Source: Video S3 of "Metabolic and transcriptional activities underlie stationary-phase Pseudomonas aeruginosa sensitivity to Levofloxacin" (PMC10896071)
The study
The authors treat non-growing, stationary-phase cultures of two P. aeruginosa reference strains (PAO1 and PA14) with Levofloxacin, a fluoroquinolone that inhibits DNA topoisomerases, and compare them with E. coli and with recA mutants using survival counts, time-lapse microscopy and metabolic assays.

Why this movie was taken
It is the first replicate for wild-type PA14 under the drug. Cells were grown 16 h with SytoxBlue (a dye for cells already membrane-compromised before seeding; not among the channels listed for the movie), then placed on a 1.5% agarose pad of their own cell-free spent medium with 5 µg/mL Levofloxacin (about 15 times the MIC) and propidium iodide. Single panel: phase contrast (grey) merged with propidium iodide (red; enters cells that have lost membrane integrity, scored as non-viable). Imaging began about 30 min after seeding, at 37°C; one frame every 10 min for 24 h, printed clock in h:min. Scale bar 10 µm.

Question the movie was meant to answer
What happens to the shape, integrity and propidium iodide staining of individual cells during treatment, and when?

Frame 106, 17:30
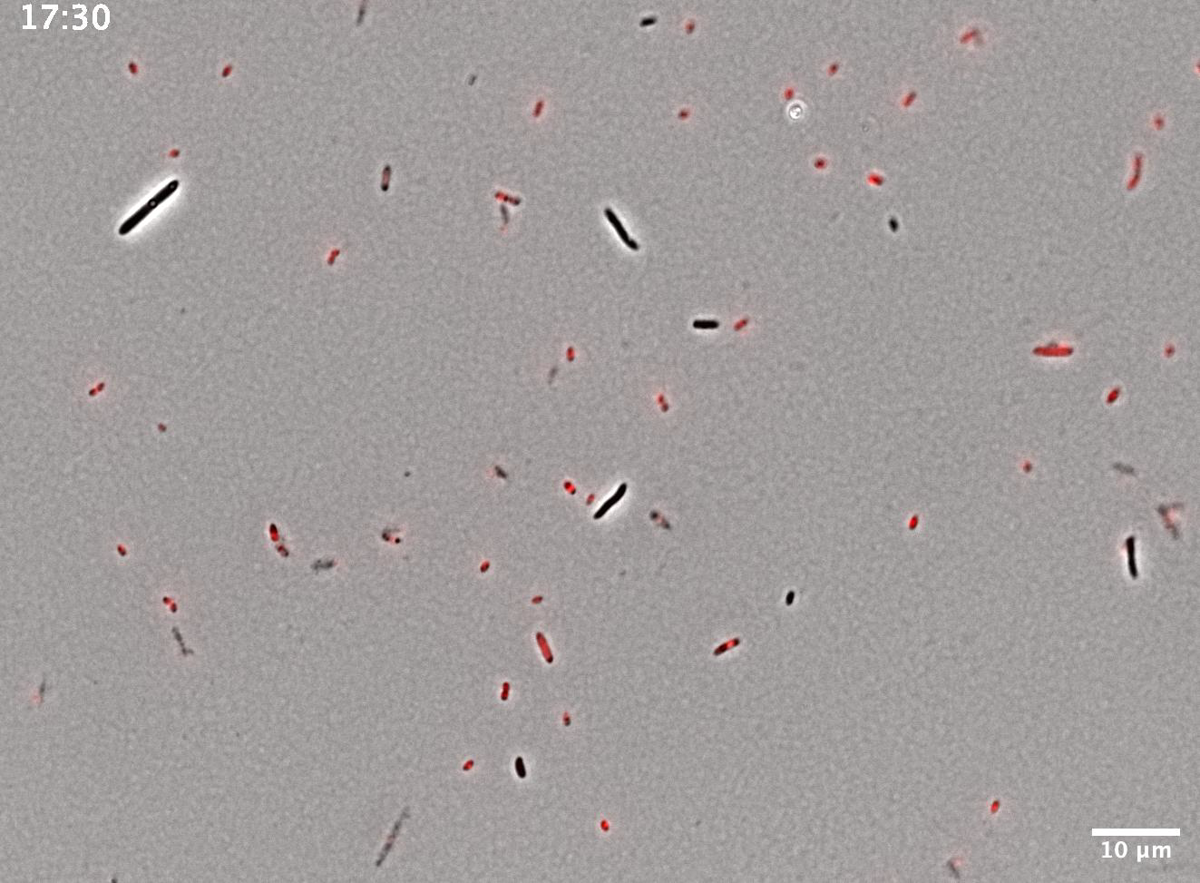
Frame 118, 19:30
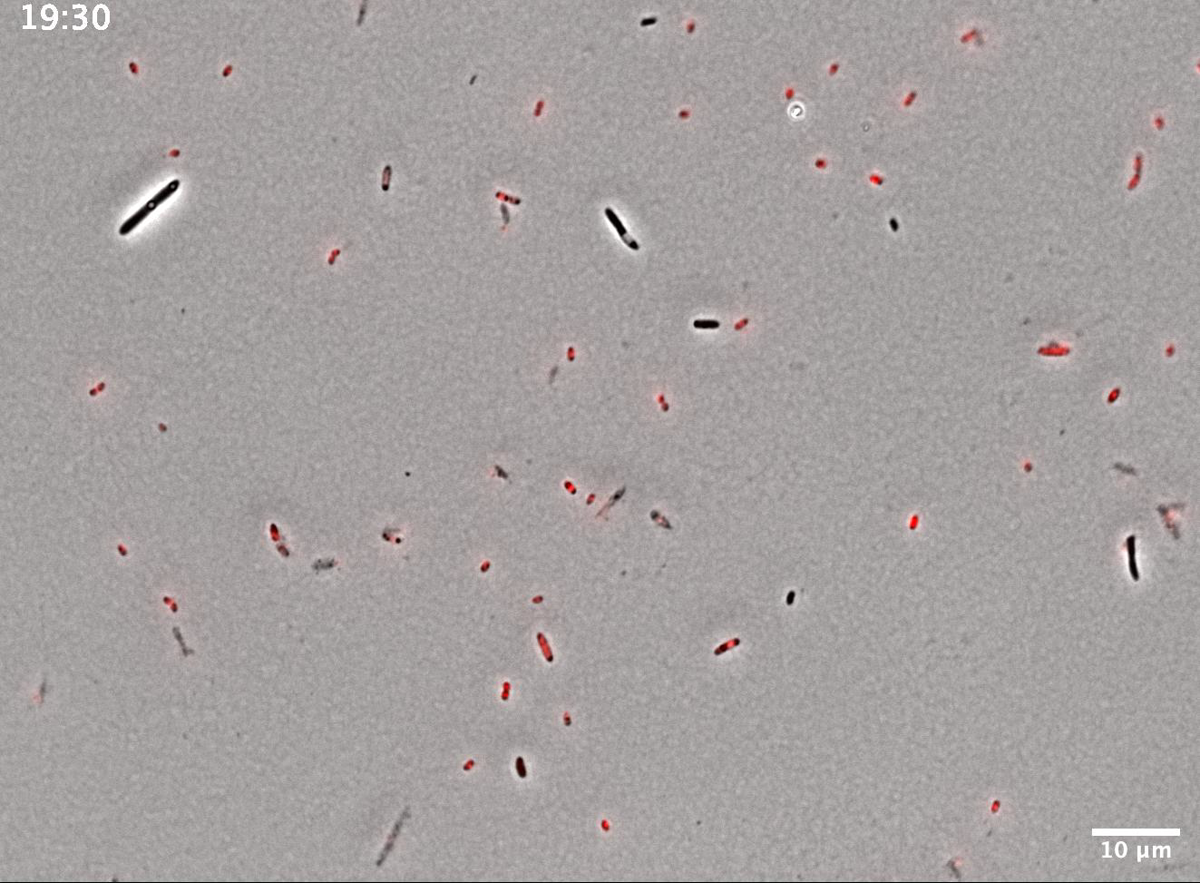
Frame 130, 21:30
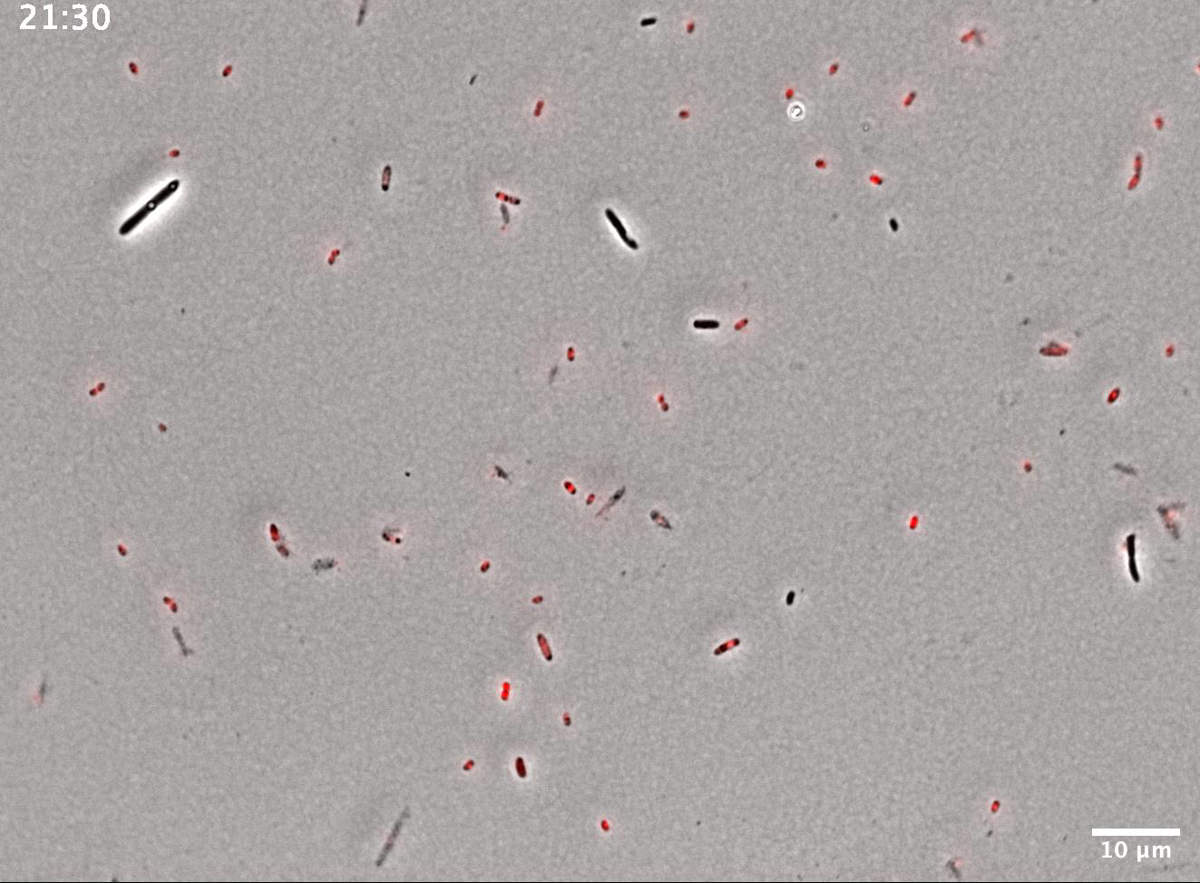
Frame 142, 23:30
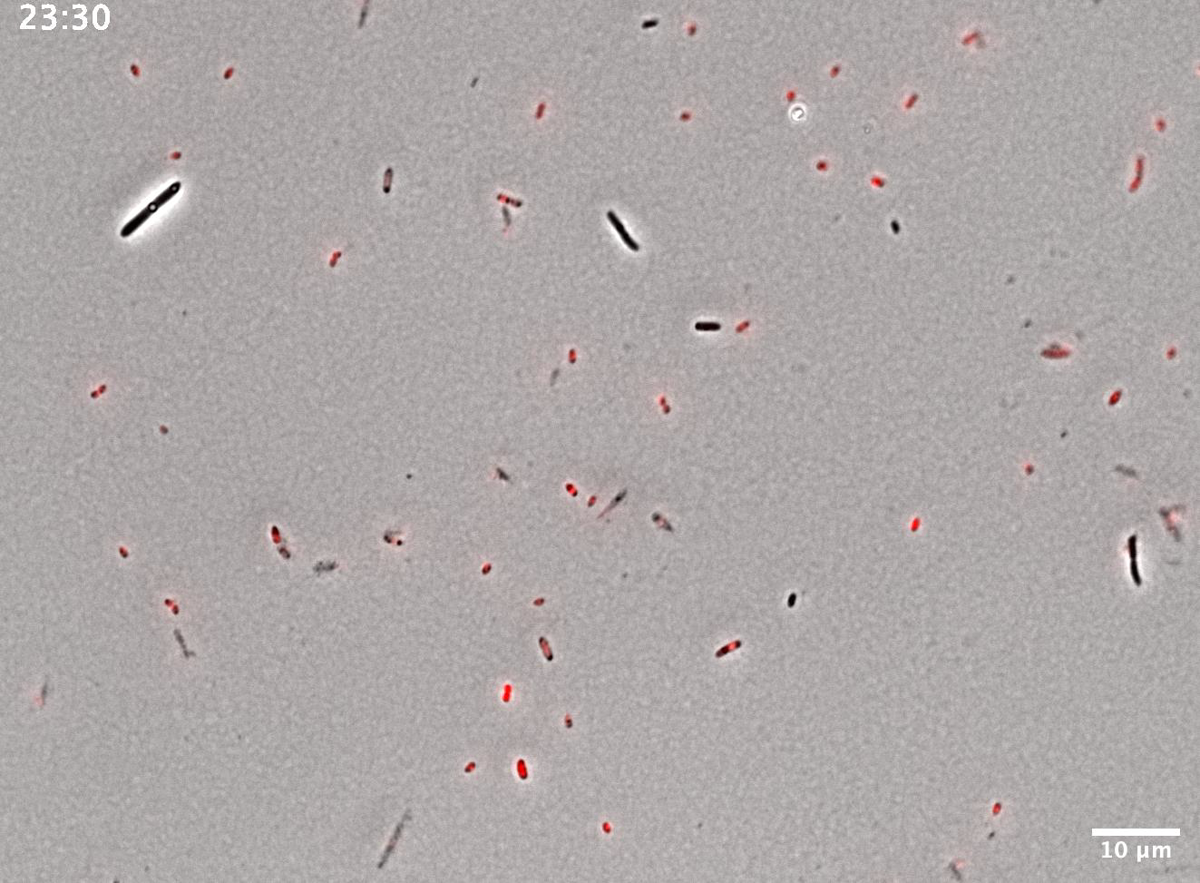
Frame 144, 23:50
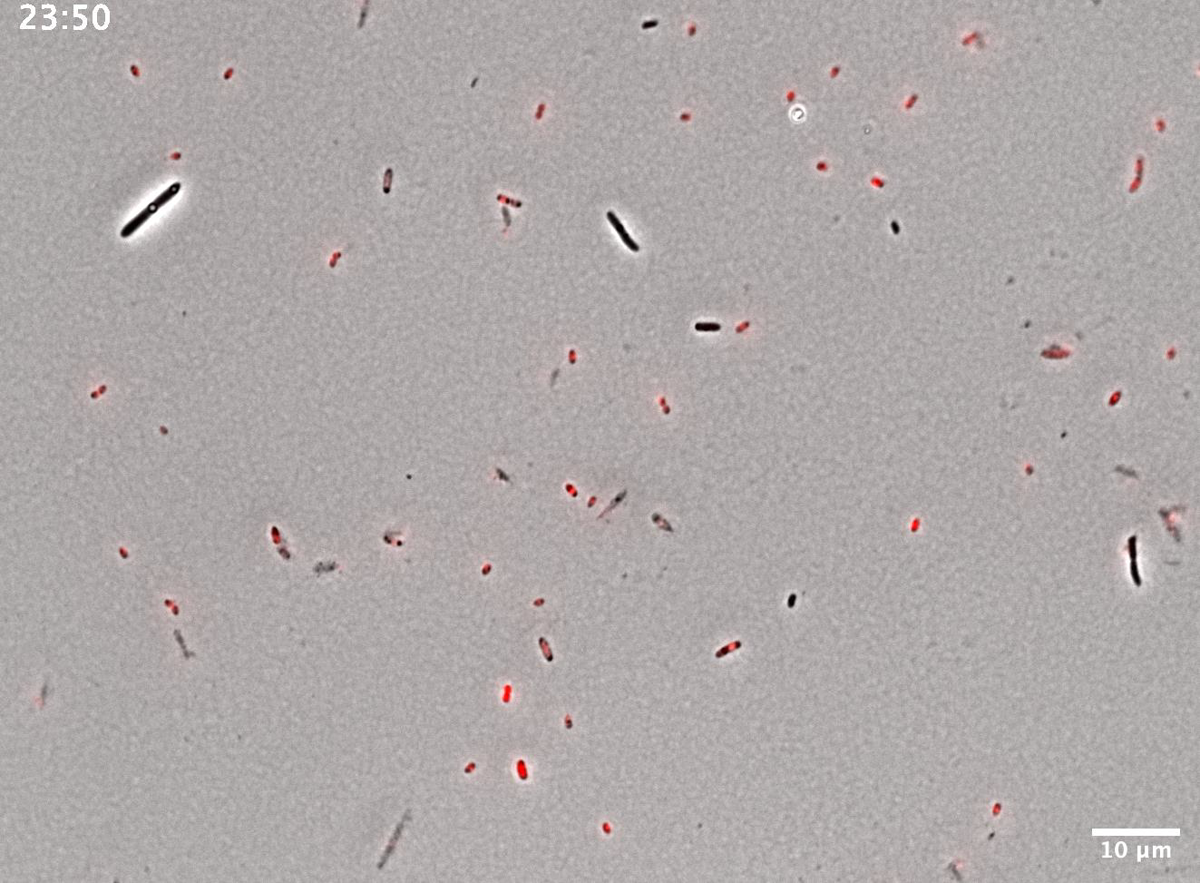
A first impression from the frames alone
A wide cytoplasmic gap opens and heals in a dye-excluding cell late in treatment. Seen: a one-sided indentation by 17:00-17:30 becomes a pale gap from 17:40 that separates a dense polar cap from the body. It is clear at 18:30, still wide at 20:30, closed by about 21:00, and the outline is smooth by 22:30. Propidium iodide never appears. Established: plasmolysis retracts the inner membrane and is reversed when water or solutes are regained. Inference: after about 20 h in drug this cell could still restore its volume locally. The gap is confined to one place, stays for hours and closes within about 30 minutes, which is odd for a uniform osmotic shift. A large vacuole, periplasmic bay or inclusion remains possible.

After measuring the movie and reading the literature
Cell under antibiotic opens then closes internal gap
After about 18 hours in levofloxacin, one elongated Pseudomonas cell developed a pale gap along one side for about three hours and then lost it in two abrupt steps while becoming shorter and without dead-cell dye entering before filming ended; in the two comparable cells found in other movies, the gap closed as the cell was becoming leaky.

What is missing comes first. No membrane or cytoplasm marker, osmotic test or regrowth test exists, so the nature of the gap and the fate of the cell are untested. Of three cells seen to open and close such a gap, only this one kept propidium iodide out, and it was followed for just 3 h 10 min afterwards.

What is seen. This PA14 cell slowly becomes a rod, its fitted length rising from about 16 to 58 px, then stops. As it stops, a notch appears on the inner side of its bend and grows into a pale zone about 1.3 µm long by 20:30. A darker strip on the opposite side still joins body and cap, and the zone is darker than the outside halo, so it is probably inside the envelope. Dye stays at background while a lysing neighbour lights up. Focus is steady and comparison rods keep their length. The observation is real.

Two corrections. Closing has two steps, 20:40-21:00 and 22:10-22:20. And the cell does not return to its earlier state: it becomes 6% shorter, only about a third to a half of the lost dark area returns, and there is no clear regrowth. 'Heals' and 'restored its volume' are too strong.

Comparison cells. One filament in Video S4 and one in Video S2 opened gaps lasting about 2 h. In both, closing was abrupt, dark area jumped at unchanged length, and dye entered from that frame or the next. That speaks against reading closure as recovery. The present cell differs by shortening and by excluding dye. No comparable closing gap was found in Videos S1 or S8, but the detector missed the S4 case; E. coli was only sampled.

Best explanation, inferred: a local plasmolysis-like bay after turgor loss (about 0.70), removed by envelope contraction with partial protoplast spreading. A vacuole or failed septum remains possible.

Fluoroquinolone-induced condensation in E. coli has been shown with markers to be plasmolysis, coincides with the end of elongation, and is called irreversible apart from brief reversal in about 10% of cells after imposed hypoosmotic shock. New here is one cell in another species with slow onset and disappearance without imposed shock.

Figs 2 and 3 and the supplement text do not describe it; scoring skipped from 7 h to 24 h. I rate it a new case of a known kind.

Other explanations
These address two questions and overlap; figures are not meant to sum to 1.
What the gap is: (a) vacuole or inclusion, about 0.15. For: small bright round spots occur in other cells, including the left rod and the S2 filament. Against: it starts as a notch open to one side and is near background, not bright. (b) wall pinching or failed septation, about 0.12. For: one-sided notch; septation is reported. Against: 1.3 µm long, with a dark strip opposite, then erased. (c) focus, drift, pad-wide shift or compression, about 0.03. Against: stable sharpness, unaffected neighbours, ~30 consistent frames.
What the closing is: (d) recovery of local volume (first reader), about 0.2. For: some dark area returns, no PI, smooth outline. Against: shorter, smaller than before, no clear regrowth; 2 of 2 comparison closures preceded or accompanied permeabilisation. (e) early inner-membrane failure, about 0.4. For: S4 gap (58-69) closed at frame 70 with red 4, 9, 14, 22 over 69-72; S2 gap (73-84) closed at 85, red 0, 2, 4, 6 over 85-88 and 11 at 94. Against: no PI here in 3 h 10 min, and the form differs: in S4 and S2 length did not fall at closure while dark area jumped (483 to 540; S2 429 at frame 76 to 479) and the interior paled slowly (0.33 to 0.45; 0.36 to 0.44), whereas here the cell shortened. (f) passive envelope contraction, remaining about 0.4.

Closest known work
PMC8055701 (Wong et al. 2021; opened). SAME: fluoroquinolone; discrete phase-light portions after hours; compartment markers show plasmolysis; elongation ends then. About 10% of condensed ciprofloxacin-treated cells briefly became turgid after an imposed hypoosmotic shock and reverted within minutes. DIFFERS: E. coli, mainly log phase (less condensation in stationary phase); onset ~1 min; SYTOX Blue rises at condensation; called irreversible; most condensed cells later lyse. LEFT AS NEW: one stationary-phase-derived P. aeruginosa cell in which the gap forms over hours and goes away without an imposed shock or PI entry during the remaining 3 h.
PMC10896071 (source; passages, Figs 2 and 3, supplement text read): same movie, event not described.
PMC8386018 (not opened; abstract only): tip plasmolysis in E. coli nlpI/mlaE mutants, without drug.

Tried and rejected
First crops were misplaced and showed background, corrected in a check. Focus and drift rejected. Pad-wide osmotic shift unlikely: comparison rods unchanged. Small PI steps at the cell are block-shaped compression steps that follow background. Automated split-core detector recovered the target (frames 109-125), but most other inspected hits were septated pairs, touching cells, a swollen cell or ghosts; it missed the S4 case, so negatives are weak. The box named 'right' in a check segmented an unreliable object and is not used. In a check S2 values at frames 80-84 split the filament at the gap (length 54-57 px) and are not used. Interior paling in this cell (0.05 to 0.11) is uninformative because a PI-negative comparison also paled (0.02 to 0.065). The S4 filament shortened during gap opening (71.3 to 68.6 px), so shortening itself is not unique to the present cell. Integrated darkness is clipped and not used.

